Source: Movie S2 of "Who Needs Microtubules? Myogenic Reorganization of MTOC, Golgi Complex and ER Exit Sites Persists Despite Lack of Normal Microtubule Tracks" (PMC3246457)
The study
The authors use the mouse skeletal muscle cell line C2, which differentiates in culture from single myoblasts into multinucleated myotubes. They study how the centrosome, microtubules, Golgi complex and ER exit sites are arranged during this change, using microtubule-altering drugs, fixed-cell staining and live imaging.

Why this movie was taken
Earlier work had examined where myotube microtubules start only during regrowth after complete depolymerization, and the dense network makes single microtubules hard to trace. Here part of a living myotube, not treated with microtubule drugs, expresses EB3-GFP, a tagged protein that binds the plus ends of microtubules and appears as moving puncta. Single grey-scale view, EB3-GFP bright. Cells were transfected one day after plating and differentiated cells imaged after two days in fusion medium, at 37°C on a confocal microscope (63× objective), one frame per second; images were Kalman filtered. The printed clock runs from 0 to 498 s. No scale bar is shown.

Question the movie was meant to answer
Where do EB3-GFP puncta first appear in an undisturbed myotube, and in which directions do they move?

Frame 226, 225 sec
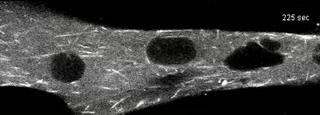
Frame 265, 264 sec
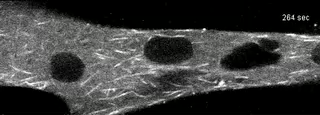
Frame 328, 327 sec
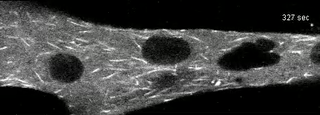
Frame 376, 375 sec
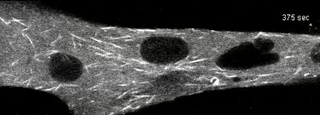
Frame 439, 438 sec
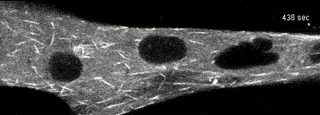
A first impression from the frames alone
A bright dot outside the myotube drifts at about the same pace as the moving nuclei. Seen: from about 200 s a small bright dot sits in the dark space beyond the upper margin and shifts steadily toward the broad end. By eye it moves about a fifth of a middle-nucleus length between 225 and 498 s. The middle nucleus, the leading end of the tapered nucleus and the marginal cluster move by about the same amount, whereas the round nucleus and the visible edge of the farthest nucleus move much less. Inference: if the dot is attached to the myotube surface or to a thin unseen process, a whole cortical and cytoplasmic segment is sliding or shortening, so motors carrying nuclei one by one would not be needed. If it is on the dish, field drift contributes and the 'stationary' nuclei are moving the other way. The notes lacked this external reference, and it changes how the nuclear movement is read.

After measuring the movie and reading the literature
Speck outside muscle cell keeps pace with nuclei
In one film of one cultured muscle cell, a bright speck outside the cell moves at nearly the same pace as one nucleus and the front of another, after a sudden uneven jump that looks like a twitch; the cell body may be sliding as a unit, but nothing in the film fixes the dish's position, so drift remains possible.

The bright dot is real and keeps pace with part of one myotube. Between 210 and 498 s it moves 11.1 px toward the broad end (about 3.8 um). Of four nuclei, the middle one matches (11.3), the tapered one matches only at its leading edge (11.1; trailing edge 6.5), and the round (2.6) and far (4.1, cut edge) do not. The marginal cluster moves 10.4. The dot stays within 0.33 px rms of the middle nucleus, but time constants differ and small fluctuations are not shared with it. Two fainter specks move with the dot.

What is missing comes first: nothing marks the dish. Background correlation could not decide. With the dot taken as dish, middle nucleus, tapered front and cluster become static within 0.5 px, and round and far nuclei move 7-8 px the other way. That possibility stands at about one in four.

An earlier event favours the other reading. At 155-161 s round nucleus, middle nucleus and cluster jump 3-5.5 px right and the tapered nucleus 5-16 px left; a vacuole between them hardly moves. All three tracked nuclei have their largest step of the movie here. The tapered nucleus shortens from 56.6 to 47.3 px and is back to 55 by about 200 s; the cell briefly widens. Rigid shift and blur controls do not reproduce this. A new focal plane in a tilted cell was not modelled and surely contributes. The specks enter at the border in the same seconds.

Seen, then: one uneven inward step, partial re-lengthening, and slow movement of a middle group with outside specks. Untested: that the step is a contraction, that the specks are attached, and that adhesion slipped. Measurements against: the dot moves left while its nearest nucleus at first moves right, and the middle nucleus was creeping left before the step.

None of four other movies opened repeats it: S1's outside dots are still and S3 has no step (maximum 0.5 px); S6 and S7 show shifts of up to 2.5 px over four frames under different handling.

Passages read in the paper report neither dot nor step; nuclear position changes needing refocusing are mentioned for washout. Figure 9A is one frame without the dot. Spontaneous contraction of cultured C2C12 myotubes is known (PMC3534077). What remains is a caution: nuclear speeds from this film should not be read as motor transport.

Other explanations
1. Dish drift, dot on the dish: about 0.27. For: dot, middle nucleus, tapered leading edge and cluster agree within 0.5 px end to end once the dot is subtracted (-0.3, -0.4, -0.5), just what static objects under drift would give. Against: round (+8.1), far edge (+6.8) and tapered trailing edge (+4.1) would then all be moving toward the narrow end at a rate matching the drift; the lower-left notch stays at 68.8 to 68.2 px (y 105), though cell margins can move. S1 shows a steady dish in another recording only. Uniform drift alone, with nothing moving in the cell, is excluded.
2. Refocus or stage bump at 155 s as the whole cause of the step: about 0.15. For: ghosted frames (partly Kalman lag), changed nuclear outlines; the authors mention refocusing in the washout experiment. Against: rigid-shift control gives equal shifts everywhere; blur moves nuclear edges by at most 1 px. Blur does not model a new plane in a tilted cell, so this is not excluded as a part.
3. Motors hauling nuclei one by one as the main cause: about 0.03. Against: cluster and outside specks move likewise. Not tested by any drug; may explain the slow pre-event creep.
4. Freely floating debris: unlikely; smooth slowing path, several specks moving alike.

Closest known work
PMC3534077 (opened, keyword passages) is the nearest: cultured C2C12 myotubes contract, a few spontaneously by day 5. Same: contraction of cultured myotubes of a related line. Differs: no nuclear tracks or slow recovery in the passages read; here two days in fusion medium. Left as new: only the uneven step with slow group movement, in one cell.
PMC5640514 (opened, keyword passages): nuclear positioning in myotubes by nuclear-envelope microtubules and motors. Same: myotube nuclei. Differs: motor-based; no outside reference in the passages read.
Not opened, search openings only: PMC1971230 (EB3 in myoblast fusion), PMC8655078 (drift correction).

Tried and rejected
Background cross-correlation for a dish reference: no stable pattern; pixel correlation gone by 24 frames, so undecided. Shared fluctuations after detrending: null for round, middle and cluster; marginal for tapered; vertical trends agree (r 0.4-0.9) but not after detrending. Edge irregularities as landmarks: no mark could be followed reliably. Far nucleus as reference: only its cut edge is visible, its exponential fit failed and it is focus-sensitive. Cluster under blur: measure fails, so only nuclear edges serve as the blur control.

